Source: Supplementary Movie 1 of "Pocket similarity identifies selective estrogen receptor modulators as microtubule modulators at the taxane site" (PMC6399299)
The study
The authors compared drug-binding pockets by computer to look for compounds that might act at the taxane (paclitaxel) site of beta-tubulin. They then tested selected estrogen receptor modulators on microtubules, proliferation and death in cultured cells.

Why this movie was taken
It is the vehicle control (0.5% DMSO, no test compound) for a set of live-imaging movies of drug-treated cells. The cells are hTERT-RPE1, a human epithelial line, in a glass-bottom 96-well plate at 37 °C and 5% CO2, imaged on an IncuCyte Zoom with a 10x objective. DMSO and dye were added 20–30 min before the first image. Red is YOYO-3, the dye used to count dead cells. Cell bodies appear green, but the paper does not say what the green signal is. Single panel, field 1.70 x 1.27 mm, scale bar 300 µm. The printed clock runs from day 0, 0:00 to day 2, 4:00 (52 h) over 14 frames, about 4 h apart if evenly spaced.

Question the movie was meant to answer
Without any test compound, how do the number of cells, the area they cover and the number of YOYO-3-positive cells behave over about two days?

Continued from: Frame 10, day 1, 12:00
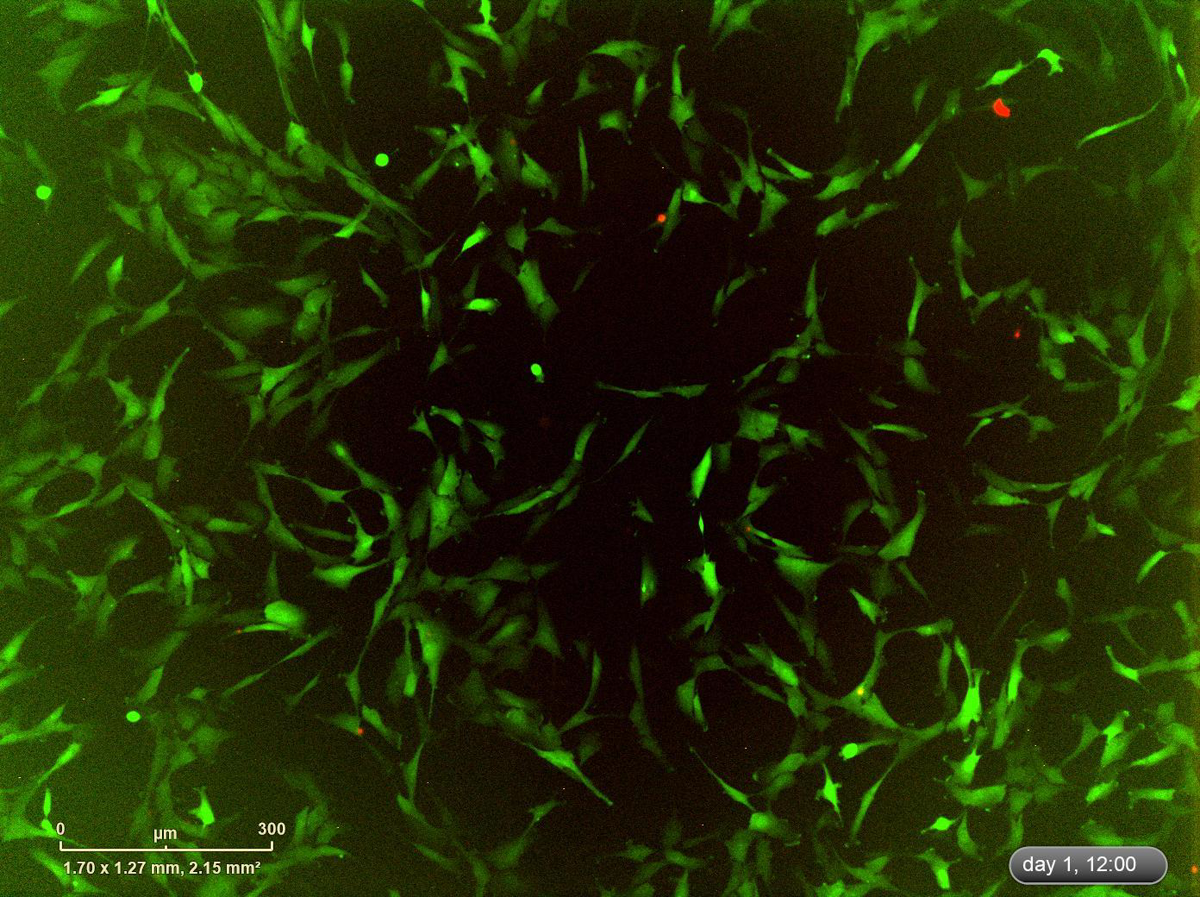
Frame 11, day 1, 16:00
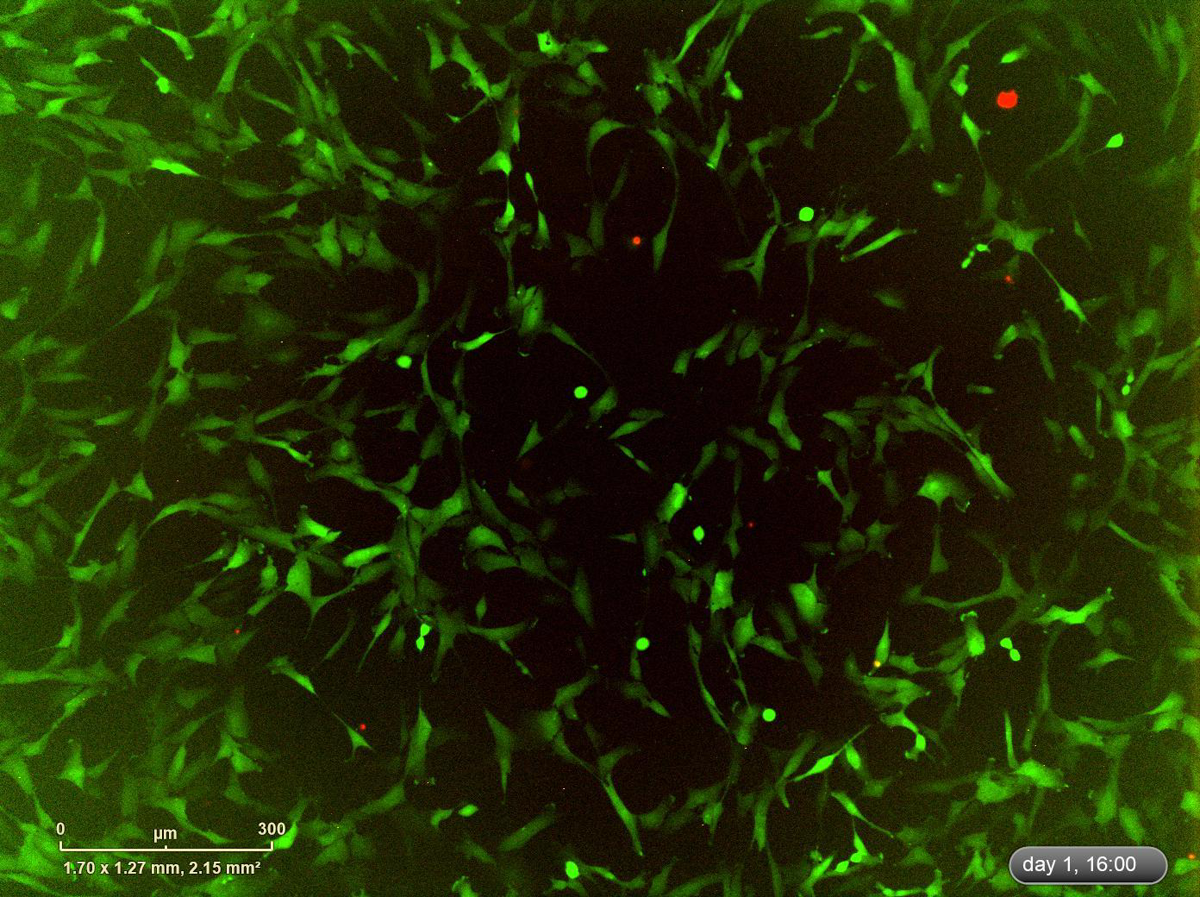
The population keeps dividing and rearranging, and more cells now appear to be in or near mitosis. About ten compact, dye-excluding cells or pairs are scattered through the well, more than at 12:00. One right of the former ring is two equal rounded bodies joined at a narrow contact, probably late cytokinesis. This second rise, about 20 h after the first, could reflect partly synchronous cycles, but 4 h sampling makes that a guess.

Beside the former arc, a long spindle-shaped cell and an oval cell over a dim, flattened margin lie where the compact cell had been, with no YOYO-3-positive remains. It has probably spread, or been replaced by neighbours, which weakens the case for a lasting block. The ring has broken into short clusters and long bridging cells, so its contacts were temporary. Cell number is modestly higher, most clearly toward the upper left, while central substrate stays open.

Death shows no clear rise. The arc's YOYO-3 body has moved about 40 µm and sits against a spindle-shaped cell, so living cells probably carry it.

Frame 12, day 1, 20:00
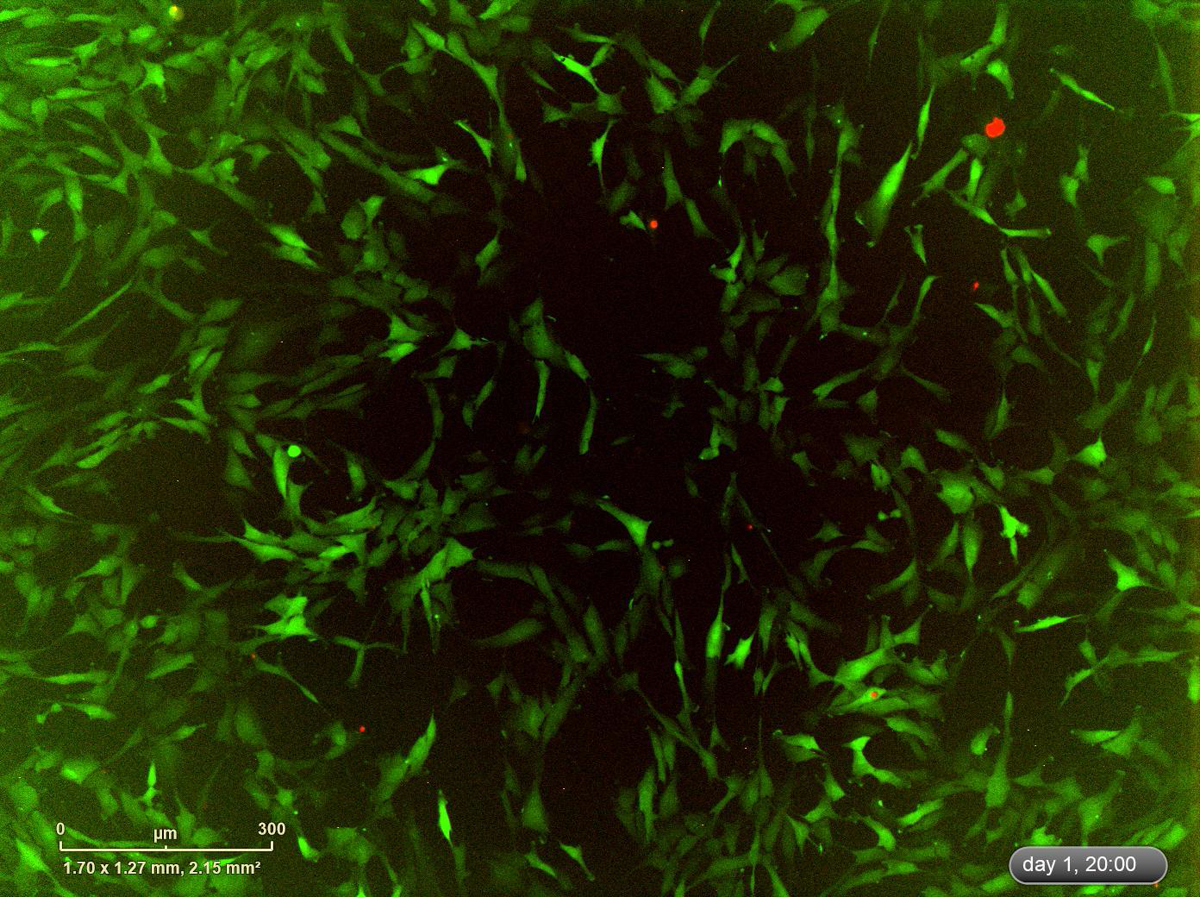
The cells counted as mitotic at 16:00 have mostly finished, and the population now shows the gain. Of the ten or so compact, dye-excluding cells or pairs, only one bright round cell, left of centre, remains obvious, and it is not at any earlier site. The dumbbell right of the former ring is gone and the vacated sites hold no YOYO-3-positive remains, so most cells probably divided and respread with working spindles. Two small, dim pairs near the centre and right of it could be daughters or cell fragments.

Spread cells are clearly more numerous, with many short neighbours side by side left of and below centre and toward the lower right, probably from division plus migration. Bare substrate persists in the upper centre.

Death remains rare. A YOYO-3-positive spot overlapping a compact cell at the upper left edge is new, either a fresh death or something carried in. The large body has moved about 40 µm, its biggest shift so far, confirming it is loose, and the arc's body now overlaps a spread cell, consistent with carriage or uptake.

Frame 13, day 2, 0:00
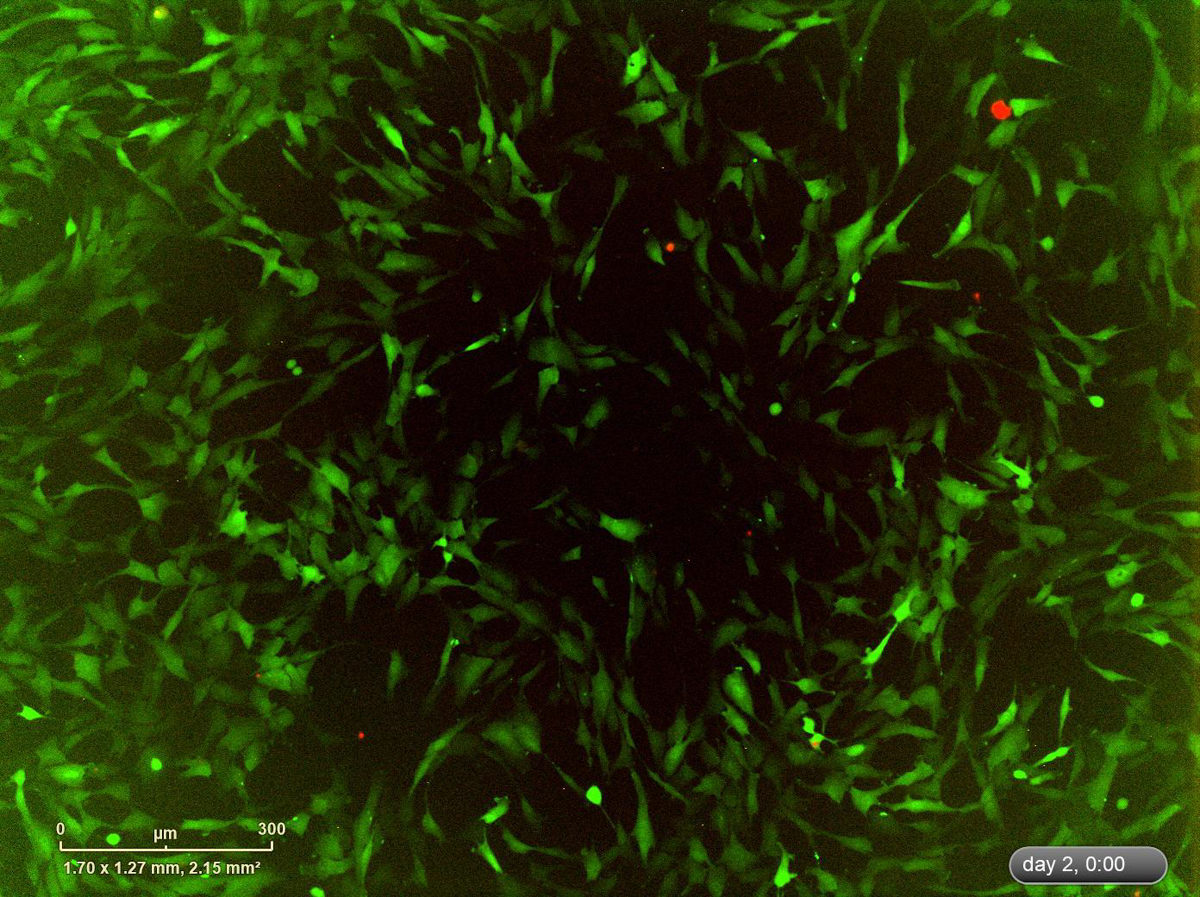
The population is still dividing and is now filling its largest gap. Spread cells have entered the upper-central substrate that was bare at 20:00, mostly as separate, elongated cells, so crawling from the margins probably did more than local division. A smaller gap remains in the centre, while the left-side cells have reshuffled into broader, closely packed neighbours.

About ten compact, dye-excluding cells or pairs are again scattered through the well. The bright round cell left of centre and the two dim pairs have left their positions without YOYO-3-positive remains. This new rise comes only 8 h after the last, which fits brief mitoses sampled from a growing population better than synchronous cycles.

Death remains rare. The large YOYO-3 body has been displaced again, by about 35 µm and in a different direction, and cells now lie against it. The spot at the upper left edge shifted with its compact cell, and another near the upper centre moved about 35 µm alongside its neighbour, consistent with carriage. The arc's body has left its site; a spot beside bright cells about 105 µm away may be the same one.

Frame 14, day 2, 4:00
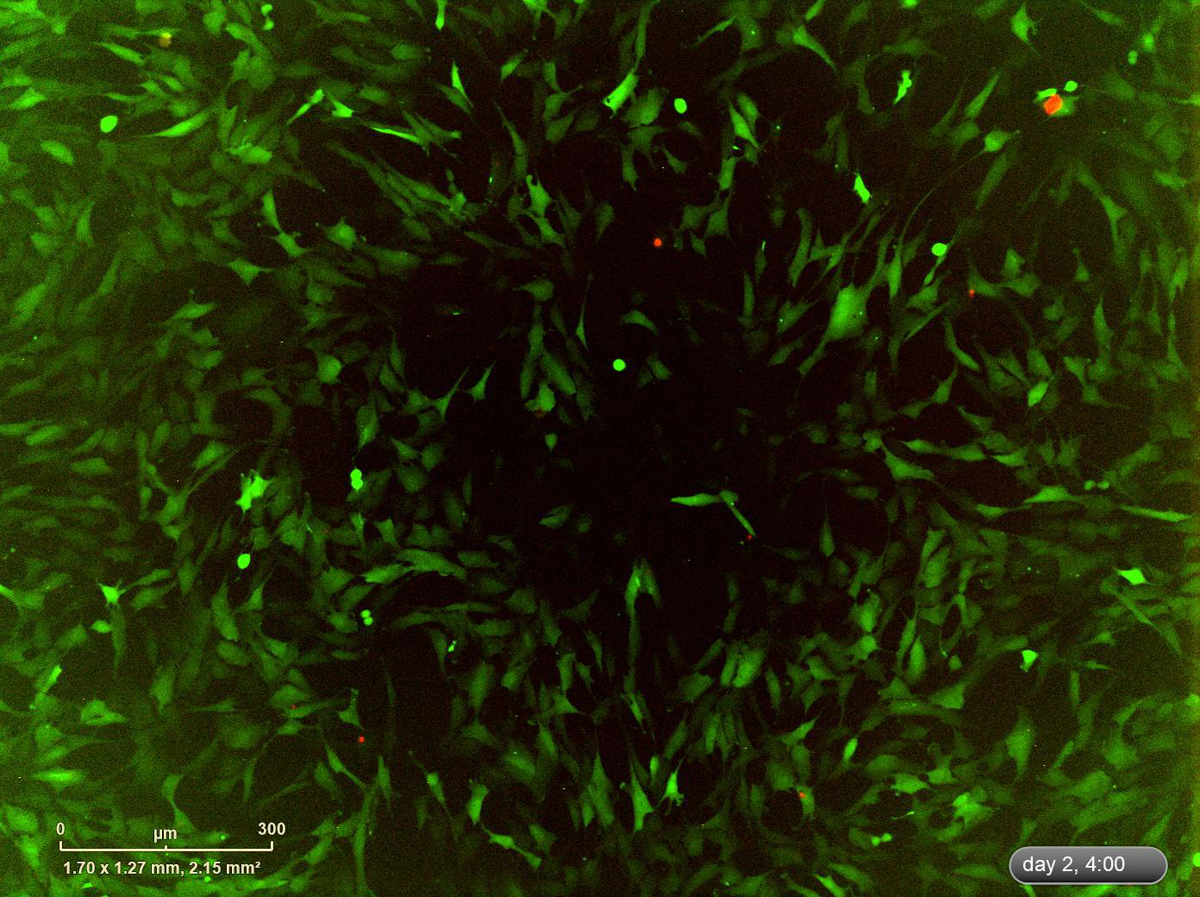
The population is still dividing and crawling as the movie ends, and crowding has not visibly stopped it. Broad, closely packed cells have closed much of the open substrate in the upper left, through migration plus division. The central gap persists, with one long, bent cell and several very dim cells inside it, so it is sparser than its surroundings but not empty.

About ten compact, dye-excluding cells or pairs are present again. Left of centre, two equal bodies joined at a narrow waist are probably in late cytokinesis, and a smaller touching pair nearby may be new daughters. The previous round cells have left their positions without YOYO-3-positive remains, again favouring completed mitosis over arrest.

Death remains rare. The large YOYO-3 body moved about 75 µm and now sits among bright, compact cells, one overlapping its rim, so it was probably dragged. Several smaller spots also shifted, by about 10–70 µm; only two specks have stayed in place throughout and are probably stuck to the substrate. Cell number has risen about fourfold in 52 h, to several hundred, with no sustained rise in YOYO-3-positive bodies: the untreated baseline is growth and spreading with little visible death.

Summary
RPE1 cells attach, crawl and divide; working spindles let them round up, split and respread, while intact membranes exclude YOYO-3. At day 0, 0:00, somewhat over a hundred cells were scattered over mostly bare substrate. By 8:00 they had elongated and made short chains; from 16:00 through day 1, 8:00 they formed clusters that later loosened. Rings and chains around bare patches appeared at day 1, 12:00 and had partly broken up by 16:00, so contacts were temporary. Round, dye-excluding cells and narrow-waisted pairs recurred, notably at day 0, 20:00, day 1, 16:00 and day 2, 0:00–4:00. They usually left their positions within one interval without YOYO-3-positive remains, favouring completed mitosis (about 30 minutes from rounding to division in other RPE1 work [PMC4946878]), although individual divisions were not followed. By day 2, 4:00 several hundred cells covered about half the field, densest at the sides, with a sparse centre. Two YOYO-3 specks stayed put throughout while most others were moved by neighbours, but their number showed no sustained rise.

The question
Without test compound, cell number rose about fourfold over 52 h, roughly two doublings at 25–27 h each, and covered area rose from about a tenth to about half of the field. Compare day 0, 0:00 with day 0, 20:00, day 1, 8:00 and day 2, 4:00: growth continued with no clear plateau. YOYO-3-positive bodies stayed at about six to ten per frame, so they fell relative to living cells. The same count climbs from about 15 to over 200 in the paper's LAS-treated well, so the dye would have shown widespread death. The direction of all three measures is clear, but exact rates are only partly answered: overlapping cells, the dim field centre and movement across edges limit counting, and detached dead cells may be missed. One control well cannot show variability or any DMSO effect.

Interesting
1. The large YOYO-3 body did not move for 28 h. It first shifted at day 1, 8:00, when a cell process reached it, then moved about 10–40 µm per interval in changing directions and about 75 µm in the last, ending among bright, compact cells. Neighbours probably dragged it, or may have begun engulfing it; the retinal pigment epithelium is a specialised phagocyte in vivo [PMC5676788]. Carriage is likely, uptake uncertain. A smaller body broke into pieces by day 0, 12:00, and a faint spot then overlapped a living cell, which fits uptake better. Confocal imaging with a membrane and an acid-sensitive label, with and without engulfment inhibitors, would test this.

2. Typical cells are about a third dimmer at the end, while a few remain bright. Two doublings would cut a preloaded, unrenewed label to about a quarter, so the smaller fall hints at a renewed signal spread through flatter cells; clipped bright cells and display scaling keep confidence low. Flat-field-corrected lineage tracking of total signal per cell would separate these.

3. Cells lined up around temporary gaps and later lay in locally parallel groups. Contact guidance probably aligns them, perhaps with contractile pulling. Alignment is clear; its cause is not. Tracking orientation at minute intervals, varying density and inhibiting myosin would test both.

